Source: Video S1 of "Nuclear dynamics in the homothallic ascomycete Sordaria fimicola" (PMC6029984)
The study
The authors set up Agrobacterium-mediated protoplast transformation for the fungus Sordaria fimicola, made strains with fluorescently tagged nuclei, and used them to follow nuclei in live cells at different stages of the life cycle.

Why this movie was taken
It is part of the description of early growth after ascospore germination. The strain (WTH2B/4, wild-type background) expresses histone H2B fused to mCherry, which marks nuclei (red); the grey image appears to be transmitted light. Single panel: a germling from one ascospore (the black oval body), with a rounded germination vesicle and germ tube growth, on malt extract agar III. Live imaging was on a Deltavision system; two frames per minute for 20 min (41 frames). A clock is printed in the first frame (00:00:00). The age of the culture is not stated for this movie; related still images are from about 6 h after inoculation. Scale bar 12 µm.

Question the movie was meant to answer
Where are the nuclei in the young germling, and how do they and the cell behave over time?

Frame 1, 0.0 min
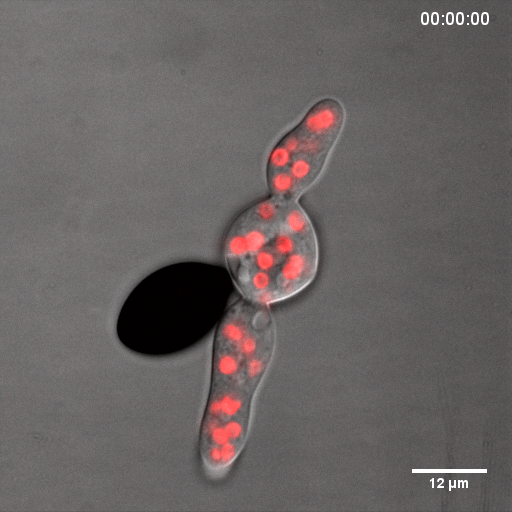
This is a young coenocyte: one ascospore has germinated into a multinucleate cell whose nuclei share cytoplasm. The opaque spore wall, dark with melanin in this genus, protected the dormant spore. On germination, protoplasm swelled out through the wall as a thin-walled germination vesicle, about 14 µm across, which has since sent out two germ tubes from opposite sides. In filamentous fungi generally, such tubes extend by delivering wall-building vesicles to the tip, turgor drives expansion, and nuclei multiply by mitosis and are carried along by motors on microtubules and by bulk flow.

H2B-mCherry labels chromatin, so the movie can test whether nuclei divide, together or independently, and whether they move with the growing tips.

The germling already holds roughly 25 nuclei, so several rounds of mitosis have probably occurred. They occupy the vesicle and both tubes, crowding toward the end of the longer tube, whose extreme apex shows no nucleus but lies out of focus. Many are round, and several have a dark centre, probably the nucleolus, which suggests interphase; clumped signals may be overlapping nuclei. Faint signal at the narrow neck of the longer tube could be a nucleus in passage or out of focus. A round, clear body just beyond that neck is probably a vacuole. No septum is evident at either neck, though a single view cannot exclude one.

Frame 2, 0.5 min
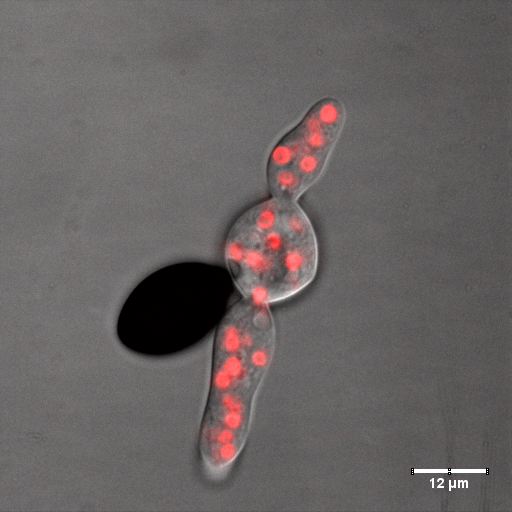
The germling is actively rearranging its nuclei while its shape stays almost fixed: in 30 s neither tip advances clearly, yet nuclei change position in all three compartments. In the shorter tube, several appear to shift toward the tip by up to about 1.5 µm, while a neighbour at the side wall hardly moves. In the vesicle, the nucleus nearest that tube seems to move the other way, deeper into the vesicle. Such unequal, mixed movements are hard to explain by one bulk stream, so microtubule motors probably contribute, although local cytoplasmic eddies could too.

A nucleus now sits in focus at the vesicle side of the longer tube's neck, with fainter signal just beyond it. This supports nuclear signal at the neck, but not yet passage through it; the nearby probable vacuole stays put. Crowded nuclei also shift in depth, so not all can be matched. The H2B signal remains largely rounded, with no clear mitosis.

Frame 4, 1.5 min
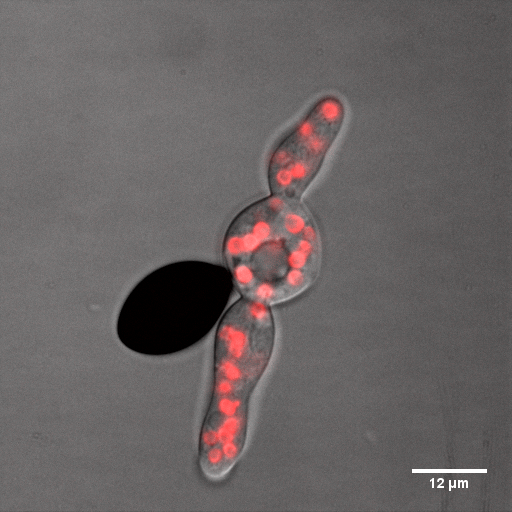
The vesicle's nuclei occupy a cytoplasmic layer around a large central body, about 6 µm across and probably a vacuole. Roughly ten nuclei surround it, with faint H2B signal overlying it, probably from nuclei above or below. The focal plane shifted in the last 30 s, so this layout was largely revealed rather than newly built; a dark patch already lay here. In fungi generally, vacuoles store solutes and help maintain turgor, and here one would leave nuclei only a peripheral route between the tubes.

Separate nuclei now flank the longer tube's neck, one on each side, near the earlier sharp and faint signals. The fainter signal was therefore probably a second, defocused nucleus, and no passage is demonstrated. Nuclei still stop about 2–3 µm short of that tube's apex, while one stays almost at the shorter tube's tip. Ring-like H2B signals favour interphase with unlabelled nucleoli. The earlier count of 25 was probably low, but the extra nuclei do not indicate division, and neither tip clearly grew.

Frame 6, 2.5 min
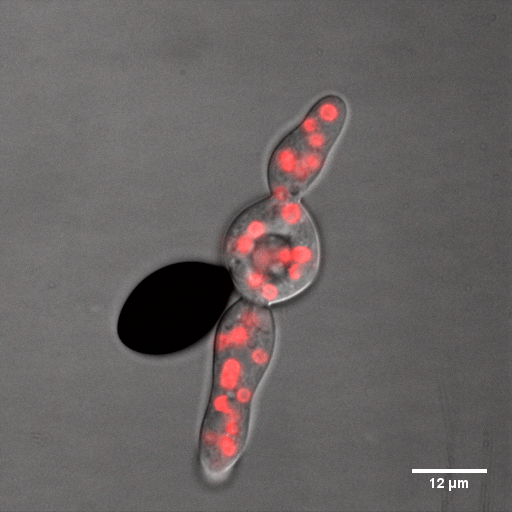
The germling is moving nuclei from the vesicle toward its shorter tube. One nucleus advances steadily into that tube's neck, about 1.5 µm in 1 min, and a larger one follows by a similar distance. Neither has clearly passed through, but nuclear signal within the neck argues against a complete septum there. The nucleus at the tube's apex holds its place or drifts slightly backward, so this is not a uniform stream. Motor pulling on microtubules, perhaps added to local flow, fits better.

At the opposite neck the nuclei do not cross: the one on the vesicle side stays, while the one inside the longer tube moves away from the neck and blurs. H2B signal now lies more sharply over the central vacuole, suggesting that nuclei also travel above or below it, so the earlier "peripheral route" is better pictured as a cytoplasmic shell. An elongated signal in the longer tube comes from two neighbours converging, probably overlapping, rather than from division. Neither tip clearly extends.

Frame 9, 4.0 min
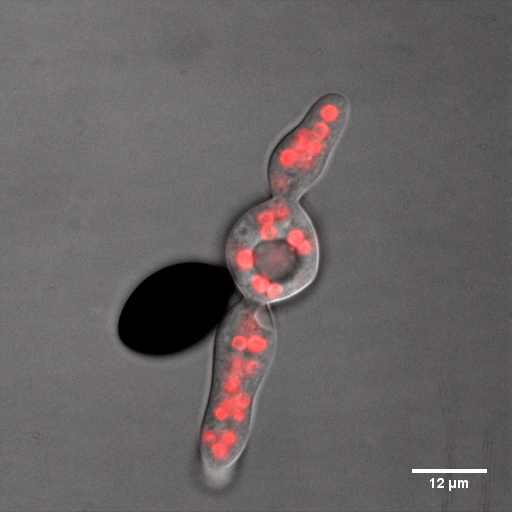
The germling now appears to have passed one nucleus into its shorter tube. The smaller nucleus at that neck moved about 2 µm, to the tube's base, then slowed and blurred, so its identity is likely but not certain. That weakens the case for a closed septum. The larger nucleus did not follow as I suggested: it hovered at the vesicle side, then retreated or left focus by 4.0 min. Two others had meanwhile come up beside the neck, one possibly covering about 3 µm in 30 s. The neighbour at the longer tube's neck barely moved. Such individual advances and stalls fit intermittent motor pulling better than one stream.

Most nuclei over the vacuole shifted aside or out of focus, so the cytoplasmic shell is clearer. The elongated signal in the longer tube resolved into separate round nuclei, supporting overlap rather than mitosis. That tube's leading nuclei edged up to about 1 µm forward, behind an end that is out of focus again, while both tips gained little, probably under 1 µm.

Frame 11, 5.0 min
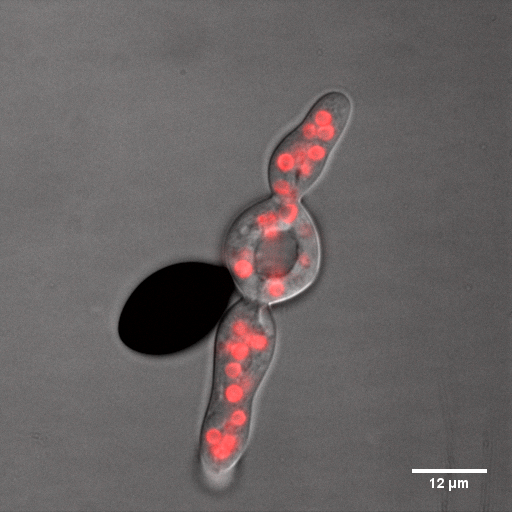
The germling keeps extending while its nuclei move independently of the tips. The shorter tube's apex advances about 0.5 µm, yet its leading nucleus slips back more than 1 µm, widening the nucleus-free tip. Growth there evidently doesn't need a nucleus held at the apex, and bulk flow toward the tip can't explain this retreat. Opposing motor pulls or local backflow might. In the longer tube, two mid-tube nuclei shift tipward, one by about 2 µm in 30 s before slowing; the apical group barely advances.

At the shorter tube's neck, the probable arrival stalls at the tube base and edges back about 1 µm. Another nucleus waits on the vesicle side, and faint H2B signal between them suggests an open neck, without proving another passage.

The central body briefly elongates and tilts, and the clear body at the other neck narrows. Such deformation fits flexible vacuoles, though focus may contribute. Several vesicle nuclei leave focus; chromatin shows no clear mitosis. One crescent-shaped signal probably reflects an off-centre nucleolus.

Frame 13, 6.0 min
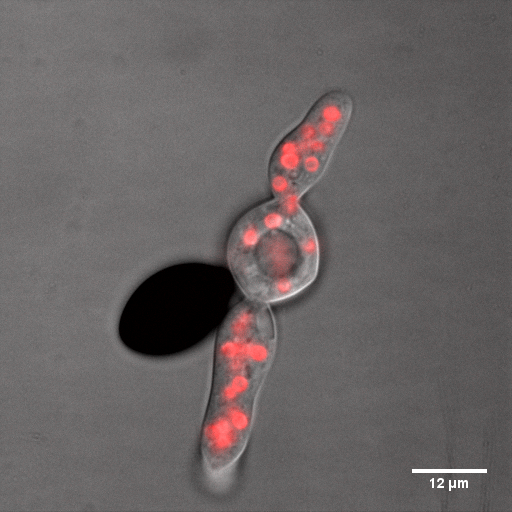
The germling is pulling nuclei around its central vacuole and toward the shorter tube. One nucleus beside the spore appears to follow the vesicle's cytoplasmic shell at a nearly constant pace, covering about 5 µm in 1 min while neighbours move far less. Such a long, directed run resembles motor transport along microtubules, although local flow could contribute.

The nucleus waiting at the shorter tube's neck stays put for 30 s, then advances about 1.5–2 µm into it. Its crescent becomes elongated along the passage, as though squeezed, though overlap with the fainter nucleus ahead could look similar. The passage is evidently open to nuclei, but this one hasn't clearly emerged.

The retreat of the shorter tube's leading nucleus was temporary: it recovers about 1.5 µm while the apex barely grows. In contrast, the longer tube's apical group blurs and probably slips backward. Near that tube's neck, nuclei move about 2 µm toward the vesicle, then stall, while the clear body widens again, supporting a pliable vacuole. No mitosis is evident.

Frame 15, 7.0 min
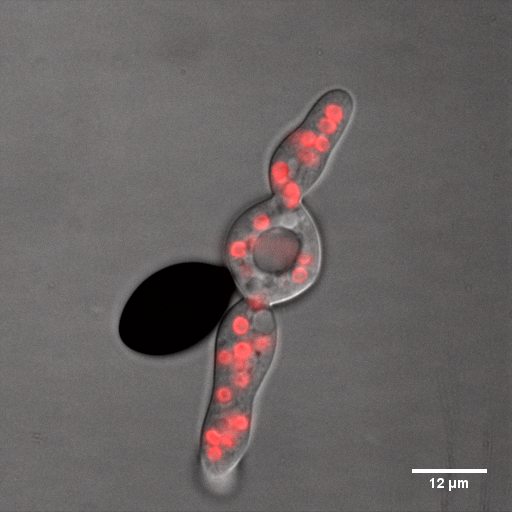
The germling is now feeding nuclei toward both tubes, while transport inside the vesicle partly reverses. At the shorter tube's neck, the H2B signal moves about 1.5 µm into the tube base and becomes two-lobed. This favours two overlapping nuclei over the single squeezed nucleus I suggested; the rear one remains in the neck. At the opposite neck, a blurred nucleus comes into view on the vesicle side and edges about 1 µm into the opening, though the focal shift may explain its sudden appearance.

The directed run beside the spore did not continue. Two nuclei there slip back about 2 µm from the shorter tube in 30 s, then nearly stop. Their shared retreat allows for a local eddy, but across the vacuole two nuclei approach each other from opposite directions, so one circulating stream is unlikely. Opposing motor pulls probably contribute.

The longer tube's leading nuclei recover over 1 µm tipward while its apex barely advances. Sharper rings with dark centres still suggest interphase.

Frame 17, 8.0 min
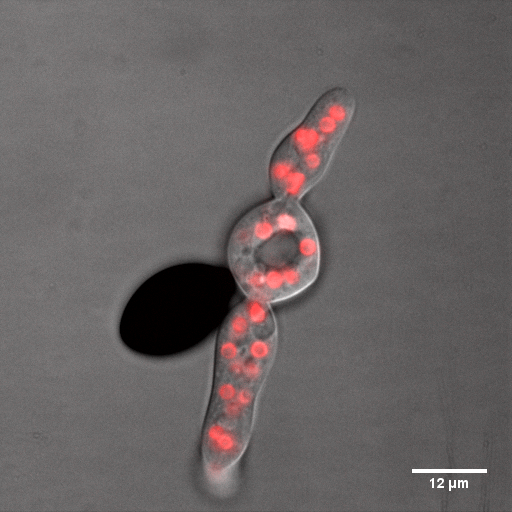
The germling now delivers nuclei from the vesicle into both tubes. At the longer tube's neck, the H2B signal stretches through the opening and its front advances about 2 µm in 30 s. It then stalls as a rounder nucleus just inside, with fainter signal behind it. This is the best evidence yet for passage there, and against a complete septum. The neighbouring probable vacuole shifts roughly 1 µm deeper, perhaps yielding to the nucleus. At the opposite neck, the overlapping pair moves fully into the shorter tube, emptying the opening while another nucleus comes into focus behind it.

Simultaneous exits in opposite directions fit individual motor pulling better than one through-going stream. In the longer tube, the leading nucleus probably edges into the end that lies out of focus, and blurs there; the other apical nuclei hardly advance.

The central vacuole looks smaller, but the focal plane changed, so it need not have shrunk. Focus could likewise explain the more solid nuclei; no division figures appear.

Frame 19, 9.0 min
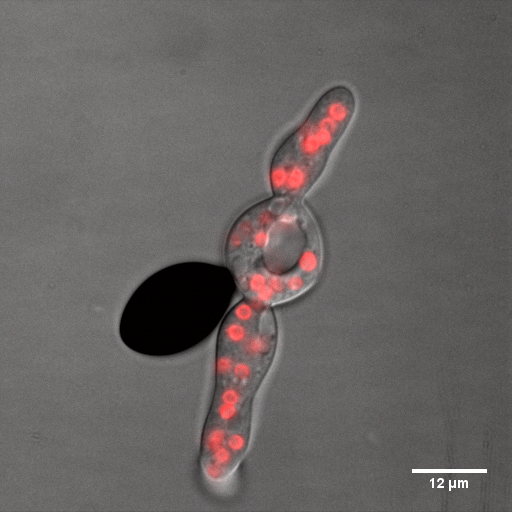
The germling completes the delivery into its longer tube, and nuclei on both flanks of the vesicle shift the same way. The nucleus at that neck clears the opening mainly by sliding about 2 µm sideways, coming to rest as a sharp ring in the tube base. Other nuclei gather on the vesicle side, with fainter signal in the neck, perhaps the next entrant.

Beside the central vacuole, one nucleus moves about 2 µm away from the shorter tube and then stalls, while one across the vacuole keeps going and speeds up. Meanwhile the vacuole elongates toward the shorter tube, so it may be displacing cytoplasm backward, though refocusing exaggerates its enlargement. Such displacement could add to motor pulling.

In the shorter tube, one basal nucleus drops back about 2 µm as the leading nucleus holds still. A nucleus near the longer tube's apex comes into focus, so that tube's end does hold nuclei even when its blur hides them. Rings persist, without mitosis.

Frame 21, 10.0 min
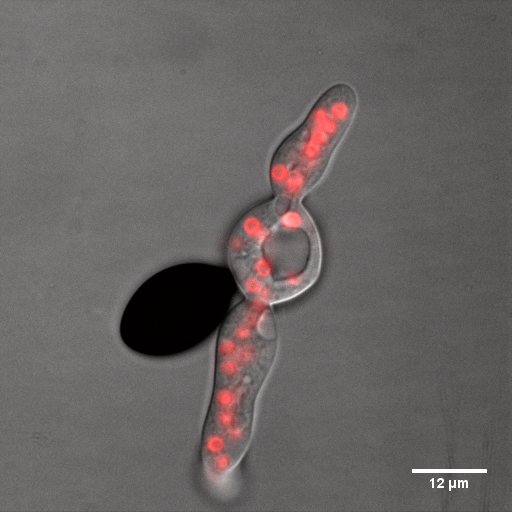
The germling is now carrying nuclei into its longer tube, and transport along one vesicle flank has reversed. A nucleus on the flank away from the spore, probably the one last seen moving away from the shorter tube, covers about 4 µm toward it in 30 s and is then gone from that place. At 10.0 min a bright nucleus lies flattened against the vacuole behind that tube's neck. It could be the same one after another 3 µm, but blurred H2B signal already lay there, so a resident nucleus may simply have come back into focus. The turnaround weakens my idea that the vacuole was displacing cytoplasm backward. Reversing motor pull fits, as would a local flow change; a nearby nucleus moves the opposite way, toward the vacuole's far end.

In the longer tube, two basal nuclei move little for 30 s, then probably advance together by about 2.5 µm, while blurred H2B signal trails through the neck, perhaps the next entrants. Their paired step may reflect a local pulse of flow: mid-tube nuclei barely move. The neck vacuole swells, then narrows, though focus changed too.

The shorter tube's apex gains about 0.5 µm while its leading nucleus stays. Rings persist, without mitosis.

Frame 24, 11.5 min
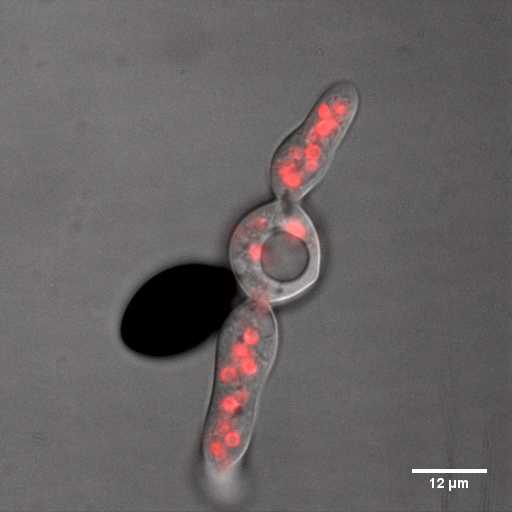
The germling visibly admits no nucleus to its shorter tube in this interval: the flattened nucleus behind the neck waits about a minute, then slides roughly 2 µm back along the central vacuole. A small, unlabelled body, probably a vacuole, settles into that neck and may obstruct it; its darkening could be focus.

Across the vesicle, a nucleus at the vacuole's far end probably runs about 3 µm toward the shorter tube in 30 s, slips back 1 µm, then is lost from view. Such a reversal again suits opposing motor pulls, though local flow could also contribute. The vesicle now shows few nuclei, with about half the H2B signal of 10.0 min; some may have left, but others probably lie above or below the focal plane.

At the longer tube's neck, a nucleus stalls for 30 s while nuclei just inside advance by up to about 2.5 µm, so entry and onward transport are not tightly coupled. That neck's vacuole narrows and disappears, probably by deforming or leaving focus.

Both tips gain little, and the rings give no sign of mitosis.

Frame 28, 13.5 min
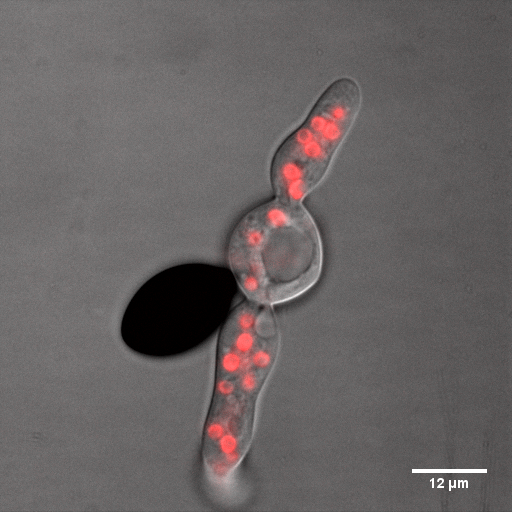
The germling takes another nucleus into its longer tube, while exchange at the opposite neck stalls. H2B signal stretches through the longer tube's neck within 30 s, squeezed beside a clear body, then shifts slowly sideways and sharpens into a nucleus at the tube base. It is probably one of the suspected entrants. Nuclei farther along move much less, again separating entry from onward transport. The clear body is probably the neck vacuole that had vanished, which narrows and rounds up again; its thin tail into the neck suggests it can deform through the opening.

At the shorter tube's neck, a basal nucleus drops back about 2 µm and lodges at the opening. Behind it, the flattened nucleus rounds up and moves across the neck's vesicle side without entering. The occupied neck may hinder it, or outward pull may be weak.

The central vacuole indents and smooths again, with focus contributing. The shorter tip gains roughly 0.7 µm as its leading nucleus slips slightly back. No mitosis appears.

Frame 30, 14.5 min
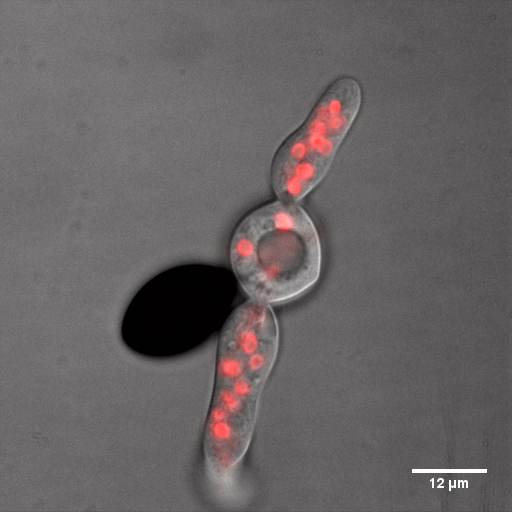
The germling is drawing nuclei in its longer tube together from both ends. The recent entrant at the base moves about 2–3 µm inward to overlap its neighbour, while two nuclei near the apex retreat about 2.5 µm over the minute, filling most of the mid-tube gap. Opposite movements in one tube exclude a uniform stream and suit opposing motor pulls, though countercurrents could contribute.

At that neck, diffuse H2B signal first streaks through the opening, then lies just inside, probably another entrant out of focus. The clear body beside it narrows within 30 s and is then lost, as before, by deforming or leaving focus.

At the shorter tube's neck, nuclei still do not exchange. The vesicle nucleus edges away, then returns about 2 µm to sit wedged and angular between vacuole and neck, perhaps compressed. The basal nucleus just backs off the opening. The rounder, smaller central vacuole may partly reflect refocusing. Neither tip clearly grows, and chromatin shows no mitosis.

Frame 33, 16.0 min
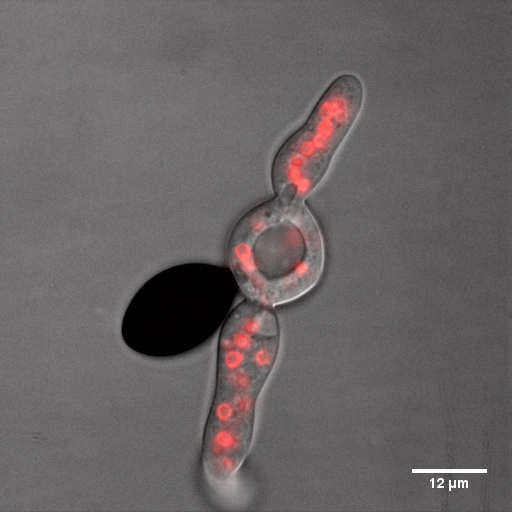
The germling spreads nuclei back along its longer tube while others queue in the vesicle. Mid-tube and leading nuclei shift together by about 1–2 µm toward that tube's apex over 1 min, then pause. This largely undoes the earlier retreat and suits a local pulse of flow as well as reversing motors. H2B signal near the apex sharpens into a nucleus. At the base, the diffuse entrant probably resolves into one beside the clear body, which has returned and persists, supporting a vacuole that deforms or shifts in depth.

On the vesicle's spore side, one nucleus moves about 2 µm toward the longer tube, then slows. Two others line up behind it, and by 16.0 min the signals merge into a 4-µm rod, probably overlapping nuclei rather than division. Fainter signal reaches the neck.

The wedged nucleus behind the shorter tube lingers, then vanishes from focus; entry isn't demonstrated. An unlabelled body, probably a vacuole, occupies that neck. The central vacuole's enlargement coincides with refocusing.

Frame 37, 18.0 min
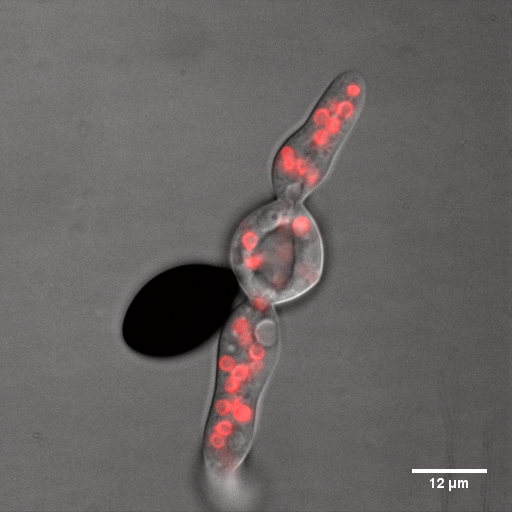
The germling now sends a nucleus toward its longer tube from the vesicle flank away from the spore, rather than from the queue I described. This nucleus follows the cytoplasmic shell around the central vacuole at increasing pace, probably covering about 7 µm in 1.5 min, and is blurred in the neck by 18.0 min. The spore-side rod separated into two round nuclei that linger there, supporting overlap. This selective departure suits motors engaging individual nuclei, though local flow could help.

In the longer tube, several basal nuclei shift about 2–3 µm tipward together within 30 s, then stall, while the nucleus at the base hardly moves. A local pulse of flow remains possible. The neck vacuole narrows and rounds but persists.

The shorter tube grows about 0.7 µm, and a small nucleus sharpens near its apex at 18.0 min. Blurred H2B signal lay about 1 µm behind that spot 30 s earlier, so it probably rose into focus with a short step rather than running up the tube; entry at its neck isn't demonstrated. The central vacuole becomes angular, with focus contributing. Rings persist, without mitosis.

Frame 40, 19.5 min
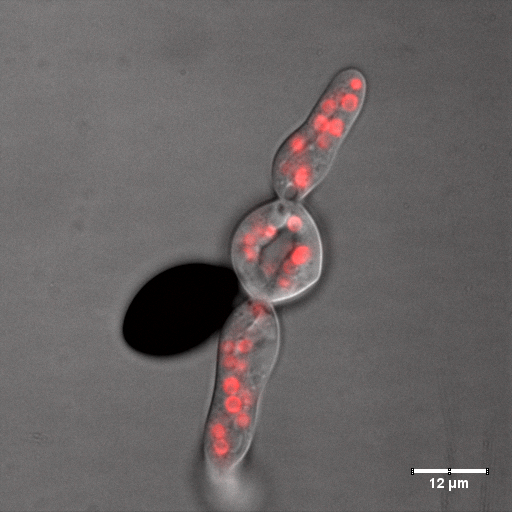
The germling's run toward its longer tube ends in a slow, tight passage: the nucleus that came quickly around the vacuole stays blurred in the neck and creeps only about 1 µm inward in 1.5 min. In the tube base ahead, several nuclei shift roughly 2–3 µm tipward, mostly in the last 30 s, while the leading pair moves about 1 µm. This graded displacement could be a local pulse of flow, but motors remain possible. The neck vacuole becomes angular, then narrows and disappears, deforming or leaving focus, as the base clears.

The spore-side nuclei drift about 1–1.5 µm away from that neck, so they were not a queue for it. Behind the shorter tube's neck, a nucleus slides sideways about 2.5 µm, then partly returns without entering; a probable vacuole still occupies the opening. Within that tube, the leading nuclei advance about 1 µm while the apex barely grows. Crescent- and ring-shaped H2B signals still suggest interphase, and no division has been evident during the movie.

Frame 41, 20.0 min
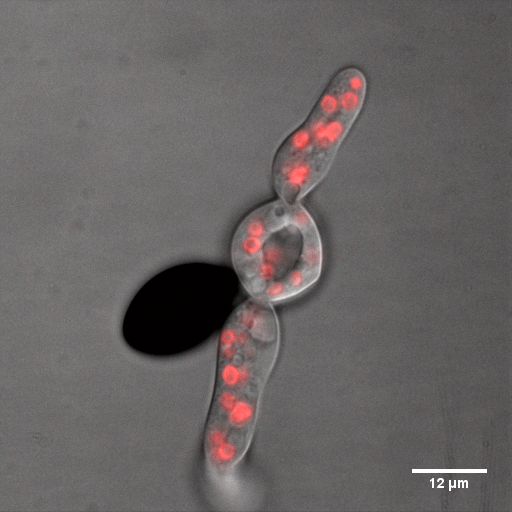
The germling probably completes the slow entry into its longer tube, while nuclei there move apart. The blurred H2B signal leaves the neck and shifts about 2 µm to the tube base, beside a clear body that fits the returning neck vacuole. Several basal and mid-tube nuclei slip back about 1.5 µm toward the vesicle as the leading pair edges about 1 µm tipward. The earlier tipward pulse thus partly reversed, and not as one stream; opposing motors or countercurrents could do this.

The vesicle's spore-side pair drifts about 1–1.5 µm toward the shorter tube. Across the vacuole, the brightest nucleus moved or left focus, and refocusing may explain the vacuole's rounder outline. The shorter tube's neck vacuole tapers into the opening; no nucleus passes.

Neither tip clearly grows over this interval, and the longer tube's end lies out of the focal plane, so neither its growth nor its apical nuclei can be read here. Over 20 min, the germling redistributed interphase-like nuclei individually, with repeated reversals and no visible division.

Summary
The germling is one multinucleate cell that builds wall at two germ tubes while redistributing shared nuclei between the tubes and the vesicle. The vesicle keeps its size, about 14 µm, so growth is polarised. From 0 to 20 min the shorter tube gains about 5–6 µm, fairly steadily, or roughly 0.3 µm/min. The longer tube's end is out of focus almost throughout. Its blurred outline spreads outward by about 5–6 µm, mostly in the first 10 min, so it probably grows too, although defocus enlarges it. Only a brief refocus at 1.5 min suggests a 2–3 µm nucleus-free apex there.

Nuclei move individually, stalling and reversing, in a cytoplasmic shell around a central body, probably a vacuole. Probable entries reach the shorter tube at 2.5–4 and 6–8 min. The longer tube receives nuclei at 7–9, 12–13.5 and 18–20 min. The vesicle's share of the H2B signal falls from about 30% at the start to 10–15% at 11.5–14.5 min, then partly recovers. No return from a tube is seen, so focal depth must account for some of this. Runs cover about 5–7 µm in 1–1.5 min, while nuclei in both tubes also retreat. Opposing motor pulls on microtubules probably dominate, with local flow contributing; neither was imaged. In several other fungi, dynein mutants cluster their nuclei (PMC7600787), which makes motors plausible. H2B-mCherry keeps round or ring-like outlines, with no division visible.

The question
The movie answers this partly. It clearly places nuclei in the vesicle and both tubes (0, 4, 9, 14.5 and 20 min); over 25 are present, but overlap and focus prevent an exact count. Nuclei move throughout, often against their neighbours or the growing tip. Stretched or blurred H2B signal at the necks (6–9, 13.5, 18–20 min) shows probable passage, which argues against complete septa, although individual identities are uncertain. Shorter-tube growth is clear when 0 and 20 min are compared; growth of the longer tube is probable. The movie does not establish the transport mechanism, the nuclear cycle, or the nuclear content of the defocused tip.

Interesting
1. The shorter tube's growth is uncoupled from its leading nucleus. Their separation widens from about 2 µm to about 5 µm by 14.5 min. It returns to about 2 µm within 30 s, at 18 min, when a small nucleus sharpens near the apex where blurred signal had just appeared; part of the late gap may therefore be a nucleus out of focus. In the paper's movie of vegetative hyphae, main tips advance about 8–9 µm/min with roughly 20–30 µm free of nuclei. The wide nucleus-free tip may thus appear as growth accelerates, a guess that one germling cannot test. Z-stacks from germling to fast hypha with labelled microtubules, plus dynein mutants, would.

2. Probable vacuoles deform and sometimes occupy the necks. No entry into the shorter tube is evident after about 8 min, and an unlabelled body sits in its neck from about 10 min. Vacuoles may gate nuclear traffic, but because traffic had already stopped, the body could equally be filling an idle passage. This is a tentative correlation, confounded by focus. A vacuolar dye, tracked in 3D and followed by local perturbation, could test it.

3. No division appears among more than 25 nuclei in 20 min. This could mean a synchronous interphase or a long cycle; asynchronous division on a short cycle seems less likely. In the related fungus Neurospora crassa mitoses are asynchronous (PMC7600787), so a long or paused cycle is at least as plausible here as synchrony. Confidence is low, because brief or defocused mitoses could be missed. Hours of volumetric imaging with a spindle marker would distinguish these.

